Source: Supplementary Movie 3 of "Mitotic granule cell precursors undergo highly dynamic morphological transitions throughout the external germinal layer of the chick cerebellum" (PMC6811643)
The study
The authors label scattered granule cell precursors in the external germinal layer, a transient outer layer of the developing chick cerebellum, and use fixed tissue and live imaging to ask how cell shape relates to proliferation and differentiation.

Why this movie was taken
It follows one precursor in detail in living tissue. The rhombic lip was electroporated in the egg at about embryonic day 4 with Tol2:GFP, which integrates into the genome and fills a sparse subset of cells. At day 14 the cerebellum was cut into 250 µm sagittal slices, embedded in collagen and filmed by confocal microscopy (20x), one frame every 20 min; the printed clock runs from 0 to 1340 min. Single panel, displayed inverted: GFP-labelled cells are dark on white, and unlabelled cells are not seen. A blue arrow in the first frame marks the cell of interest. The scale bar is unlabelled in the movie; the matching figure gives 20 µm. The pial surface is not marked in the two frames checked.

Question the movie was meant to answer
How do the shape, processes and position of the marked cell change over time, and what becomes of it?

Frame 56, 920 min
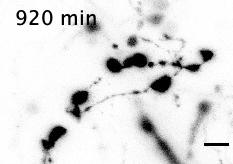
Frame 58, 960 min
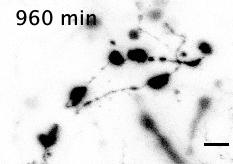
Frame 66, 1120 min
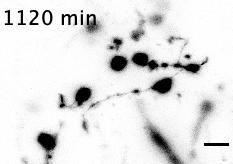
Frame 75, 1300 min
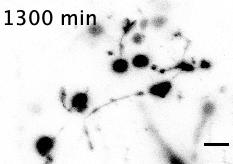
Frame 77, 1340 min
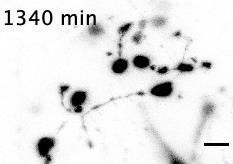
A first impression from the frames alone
Two cells that are not sisters come to look like a fresh dividing pair. At 1040 min the daughter and the round neighbour form a dumbbell with a broad bridge, much like late cytokinesis. From 1120 min they are two similar spheres side by side. The movie shows that they arrived separately, and the daughter's presumed sister lies tens of micrometres away. A fixed section of sparse clones could score this as a recent division and pair the wrong cells. That matters for a study that reads division from shape in fixed tissue.

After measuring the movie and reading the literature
Newborn cell beside a non-sister mimics division
In one filmed case in embryonic chick cerebellum, a newborn precursor came to lie against an older labelled neighbour, and for about an hour their joined outline resembled a dividing pair, but no mitosis stain or lineage test was done on them and the study's own staining method should not be fooled.

This rests on one pair in one movie, and the decisive tests (depth, mitosis and midbody stains, clonal colours) cannot be run on these files.

A marked granule cell precursor rounds up and divides at about 720-760 min. One daughter goes down and left; the other extends up and right towards a rounded labelled neighbour. That neighbour is a separate body before, during and after the division, so it is not a product of it. From 920 min the outlines join on and off. The broad bridge lasts two to three frames: its neck is about 7 px (6 um) at 1040-1060 min, holds at four thresholds, and is gone at 1100 min. While joined, the right-hand outline swells from about 150 to over 200 px and then returns, as expected if the daughter's process lay on or against the neighbour and was withdrawn. Afterwards two somata of similar size sit about 17.5 um apart, with the true sister about 42 um away. The observation is there.

Does it look like a division? Only in part. Compact telophase here is 24-26 px long with solidity 0.92-0.95; the dumbbell is 42-43 px and 0.74-0.76, which is against the claim. Crude numbers do match later separation here and in Movie 1, and rejoined true sisters in Movie 2 have a similar neck, though they sit closer.

The wider claim narrows further. The neighbour keeps a beaded process and the daughter grows one from 1100-1120 min. Saturated interiors and projection hide whether the cells touch, overlap or fuse. The mother began about 22 um from the same neighbour, so kinship from earlier divisions is open. The neighbour also halved in area early in the movie, for reasons I could not settle. Neither other movie gives a tracked repeat.

The source paper prints the pair in Fig 4I-L and traces the daughter alone. Its fixed-tissue conclusions use phosphohistone H3 and chromatin pattern, with processes on no anaphase or telophase cell, so an error in this study is unlikely; that this pair would be unstained is inference.

The general caution is known. Electron microscopy of mouse found far more joined granule cells than telophase cells, and a multicolour study reported 4 non-clonal among 31 connected pairs. What is left is one filmed example in chick of a newborn cell coming to lie against a cell that is not its sister.

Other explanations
1. Overlap in projection without physical contact: a version of the best explanation, about 40% of all probability. FOR: saturation and chosen z-projections. Nothing here separates it from contact.
2. Real cytoplasmic bridge or tunnelling connection, about 8%. FOR: connections between granule cells are described in mouse. AGAINST: continuity is not shown and the join is broad and brief.
3. Identity swap during overlap, about 5%. AGAINST: the beaded process stays on the right-hand body; areas fit. A swap would still leave a non-sister pair.
4. The neighbour is the true sister, about 3%. AGAINST: separate before and through the division.
5. A real division at 1040 min, about 2%. AGAINST: two bodies before and after, no rounded mother, processes kept.
6. Drift or threshold artefact as sole cause, about 2%. AGAINST: the neck at 1040-1060 min holds at four thresholds while drift is under 1 px per frame.

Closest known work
Nearest: PMC13298772 (opened): mouse P7 external granule layer, sparse label, Brainbow-type colours and midbody markers, used to separate cytokinetic bridges from other links; 27 putatively clonal and 4 non-clonal connected pairs. Same: joined granule cells need not be a dividing pair, and the multicolour test has been run. Differs: putative thin bridges in mouse. Left as new: one filmed newborn daughter coming to lie against a non-sister in chick.
PMC10075961 (opened): EM of mouse layer; 60 of 932 cells joined, 2 in telophase. Same caution; fixed tissue, thin connections, lineage unknown.
PMC8211449 (opened): filmed divisions in mouse explants; no non-sister pairing in the passages read.
PMC6811643 (source, opened): prints the pair in Fig 4I-L without comment.
PMC4571082 (abstract only): division plane in this layer.

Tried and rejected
Match to compact telophase: rejected. Identity swap, hidden division, drift and threshold choice as causes: not favoured. "Arrived separately": narrowed, since the neighbour is there from the first frame. "Similar spheres": narrowed, since both have processes for most of 1100-1340 min. Unresolved: the neighbour falls from 274-314 px to about 140 px in the first 300 min as a lobe separates to its right. This could be cytoplasm entering a process or an earlier division, so its own history is unknown. Searches on clone misassignment gave nothing closer by title and opening.

